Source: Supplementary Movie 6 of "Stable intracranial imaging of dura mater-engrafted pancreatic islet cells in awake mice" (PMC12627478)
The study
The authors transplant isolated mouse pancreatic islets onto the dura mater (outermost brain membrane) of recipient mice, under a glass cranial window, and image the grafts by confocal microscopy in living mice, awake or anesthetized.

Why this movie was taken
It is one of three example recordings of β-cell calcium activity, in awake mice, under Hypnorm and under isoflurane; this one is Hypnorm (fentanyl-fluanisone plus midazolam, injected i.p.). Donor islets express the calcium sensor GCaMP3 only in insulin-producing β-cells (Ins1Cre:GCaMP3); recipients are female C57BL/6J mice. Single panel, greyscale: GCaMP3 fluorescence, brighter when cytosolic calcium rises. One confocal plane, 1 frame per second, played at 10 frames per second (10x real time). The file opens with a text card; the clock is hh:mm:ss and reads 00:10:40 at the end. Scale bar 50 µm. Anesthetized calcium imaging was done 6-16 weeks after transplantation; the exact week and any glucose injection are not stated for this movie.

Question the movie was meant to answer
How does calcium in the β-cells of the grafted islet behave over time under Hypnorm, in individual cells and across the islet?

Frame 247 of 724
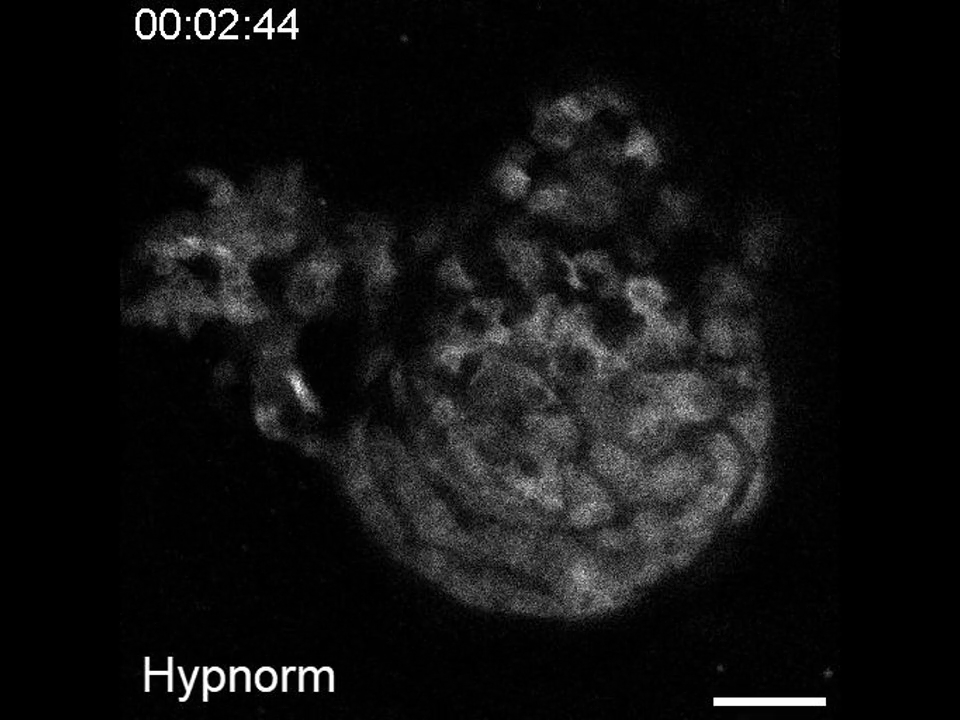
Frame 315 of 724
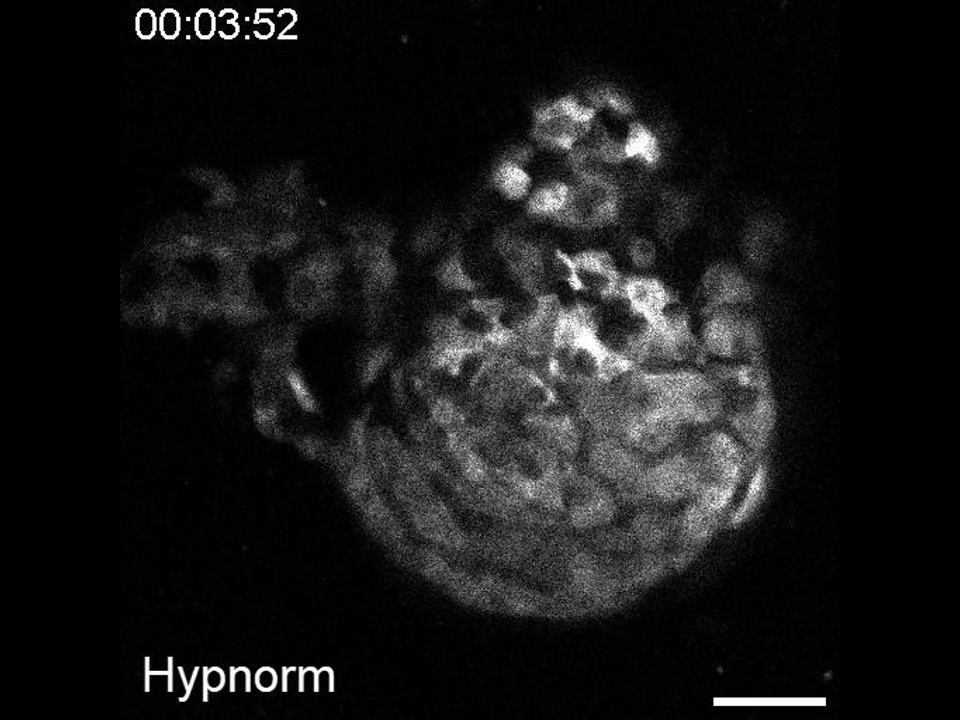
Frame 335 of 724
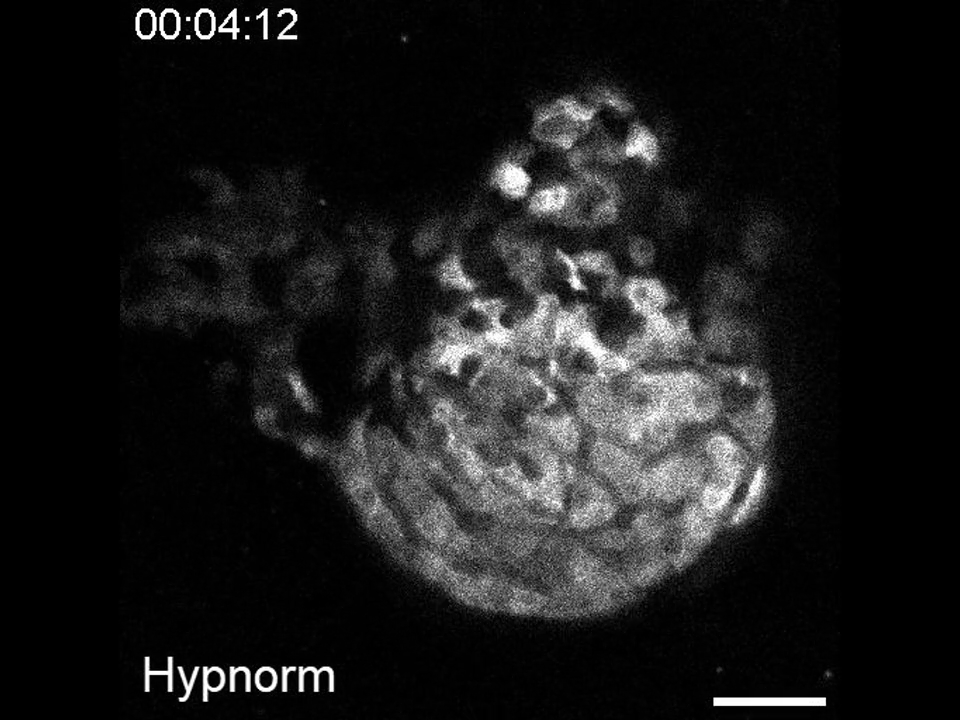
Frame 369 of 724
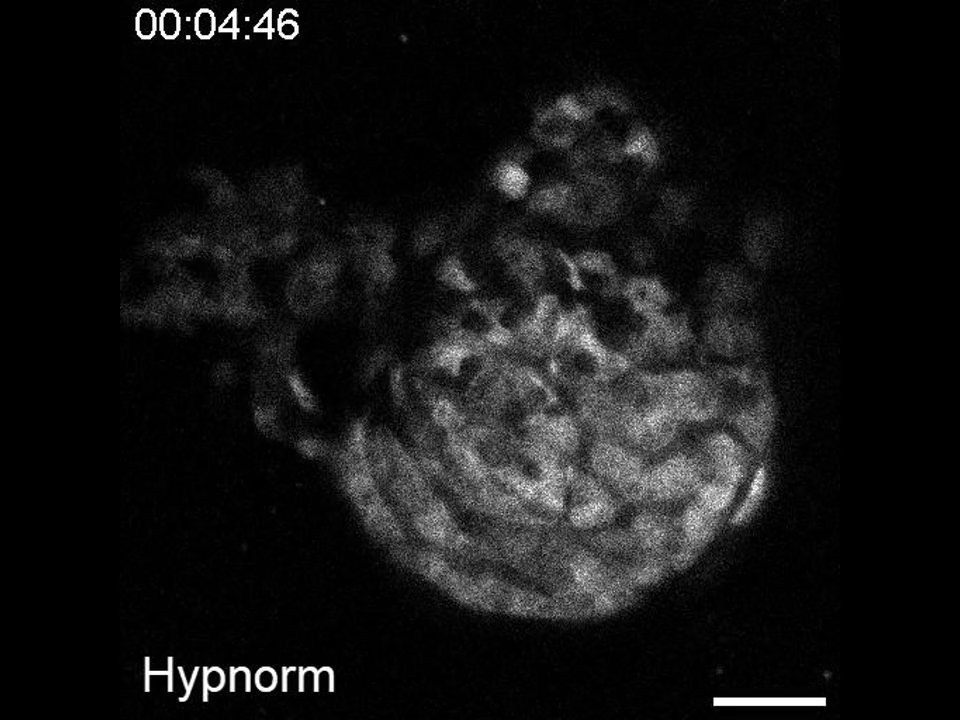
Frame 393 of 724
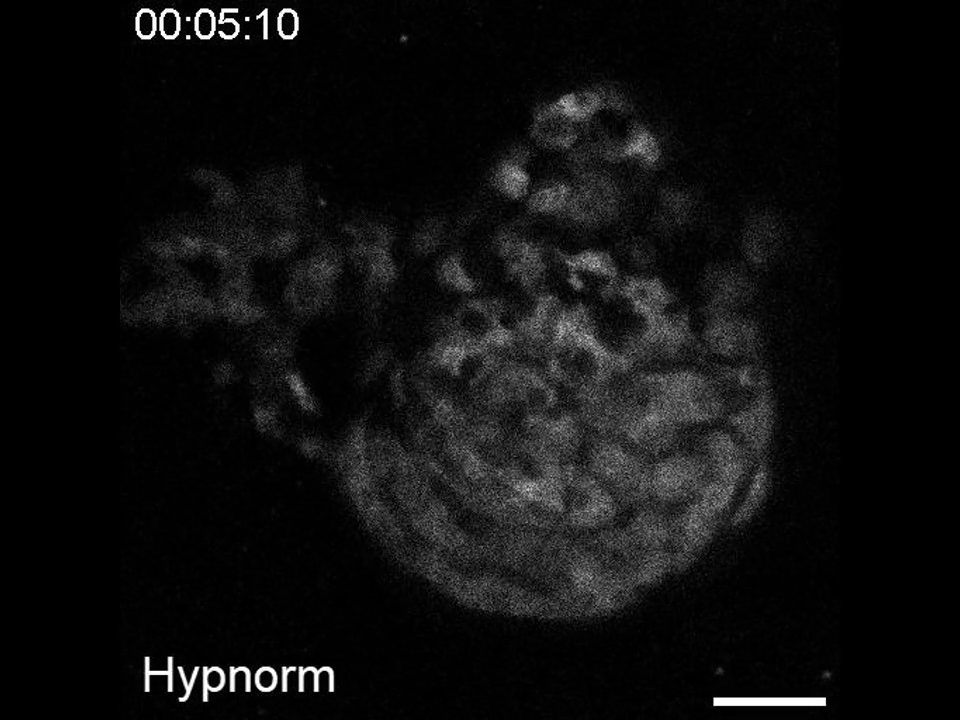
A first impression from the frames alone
Extension skips a whole slow phase while its fast pulses continue. Seen in frames: the extension joins the body's first phase late (bright at 2:24-2:36), stays low through the second (3:52-4:46) apart from brief pulses about 12-13 s apart, and joins again in the third and fourth. Established: in mouse islets fast bursting usually rides on slow metabolic waves. Inference: here the fast oscillator runs without the slow one, so the extension may have stayed refractory after its late first phase, giving a missed beat as in weakly driven oscillators. The slow phase may need local metabolic recovery rather than only electrical input from the body.

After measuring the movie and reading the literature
Islet fringe misses one slow calcium beat
In one recording under anesthesia, a loose fringe of beta-cells beside a grafted islet sat out one of the islet's four slow calcium waves while still giving small quick pulses, something not seen in four other recordings.

What cannot be tested comes first: this is one skipped phase, in one islet, in the only Hypnorm recording available, with no metabolic, voltage or coupling signal. The event is solid; its cause is not established.

The event. The body of the islet makes four slow calcium phases. In the second, 180 of 183 small areas of the body rise, but only 1 of 45 areas of the loose left extension does; in the first phase 41 of those 45 rose. The level between pulses does not rise in the extension. Drift and light spill are excluded. Small pulses continue about every 12 s.

Three details narrow the first reading. The skip is graded: the stalk joining extension to body partly rises, 6 of 8 areas. The extension is not one unit: in the third phase the inner part rejoins fully (13 of 13) but the far tip hardly does (1 of 25). And it is not the only region out of step: late in the movie 23 of 28 areas of the upper lobe are active while 0 of 183 in the body are.

Comparison. One detector applied to all movies finds 20 extension misses here in body phase 2, but 0 of 508 area-phases in the same islet awake, 1 of 786 under isoflurane, and 0 of 3973 and 3 of 3021 in a second graft. Awake, the far extension leads the body by 32-42 s in 4 of 4 cycles; under isoflurane it stays within 8 s in 6 of 6. Drug, day and focal plane are not separable.

Mechanism, inferred. I favour regional slow oscillators with limited coupling that slipped in this session, about 60%. Against it, the extension starts phases three and four close to the body, and the upper lobe's timing is loose under isoflurane too. A refractory extension is possible, but its first phase was only 6-16 s late and it stayed low for 118 s, longer than its awake or isoflurane rests. That a fast oscillator ran with no slow one is too strong, since all extension pulses stopped once the body phase ended. Those pulses may be driven from the body side: they match stalk pulses 6 of 6 and right-body ripples 5 of 6, where about half would match by chance. Yet correlation with the body is near zero, and the far tip later pulses strongly while the body is nearly quiet.

The paper does not report this; Figure 4f crops the extension out. Nearest known is regional asynchrony in vivo in Robo-deficient islets. What is left as new is one region of a non-mutant graft missing a slow beat, still pulsing, then rejoining in part. Repeated Hypnorm and awake sessions of lobed grafts would test it.

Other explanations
1. Refractory after a late phase (reader's idea), about 35% as a contributor. For: 62 s from extension-cell off (168) to body-right on (230). Against: "late" is only 6-16 s; it stayed low to 286 s, 118 s after its own phase, longer than rests of about 56-90 s awake and 68-76 s under isoflurane. Its other Hypnorm rest was also 116 s (464 to 580), so recovery would have to be generally slower in this session. Dependence on lateness: 1 event, untestable.
2. Slower local oscillator, no missed beat: about 40%, overlaps the best explanation. For: onset intervals 280 then 188 s, smooth decline to one minimum near 330 s. Against: close onset with the body in phases 3 and 4.
3. Fast oscillator without a slow one (reader's wording), about 15%. Against: in the far left pulse size falls through the skip, and throughout the extension pulses stop at 290-340 s. Not uniform: pulses in the extension cell and stalk do not shrink before 286 s.
4. Pulses driven from the body or stalk, about 45%, raised after the recount. For: stalk pulses match 6 of 6, body right 5 of 6, body lower-left 4 of 6 within 2 s (with 7 body peaks in 70 s about half would match by chance); amplitude largest in the stalk, which leads by about 1 s; pulses stop when the body phase ends. Against: body correlation 0.02-0.22, no surrogate test significant, including the stalk (p=0.29); at 490-570 s the far left pulses strongly (RMS 8.2) with body RMS 0.5-2.
5. Drift, focus, bleaching, spill: under 3%.
6. Local perfusion or glucose difference: about 15%, no data.

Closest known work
NEAREST: PMC8289414 (opened, a check, passages). Intravital mouse islets; controls are highly synchronous; some Robo beta-knockout islets have distinct areas synchronous locally but not with distant areas; mixed fast and slow oscillations occur in vivo. Same: regional independence tied to architecture. Left as new: a region of a non-mutant graft that misses one slow phase, with fast pulses continuing, and rejoins later.
PMC8021717 (opened, a check, passages): slices; fast activity peaks with the slow component, the link can be weak, slow events are phase-shifted and shifts change over time. Different: slow layer is described as more global than the fast one.
PMC11820133 (opened, a check, passages): the wave axis changes substantially in 57% of 25 islets. Different: no missed region seen in the passages read.
Not opened: PMC10803032 and PMC10557430 (coupling and metabolic synchronisation).

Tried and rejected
Drift, duplicates, brightness spill: rejected. Skips in other movies: searched with a detector that finds the skip here; 0 of 4 movies. An earlier lenient version for Movies 9 and 10 had no positive control, so a check replaces it. Body drive of the pulses: correlation and surrogates show no significant body link, but only about 30 samples and low power; peak matching leans the other way. Unresolved. Late-phase dependence: one event, cannot be tested. "Extension as one unit": rejected, far tip and inner part differ in phase 3. Awake rest times are approximate because single pulses split the threshold crossings. Narrow-window detector also flags one top-lobe tile in phase 1 and one other tile in phase 4.

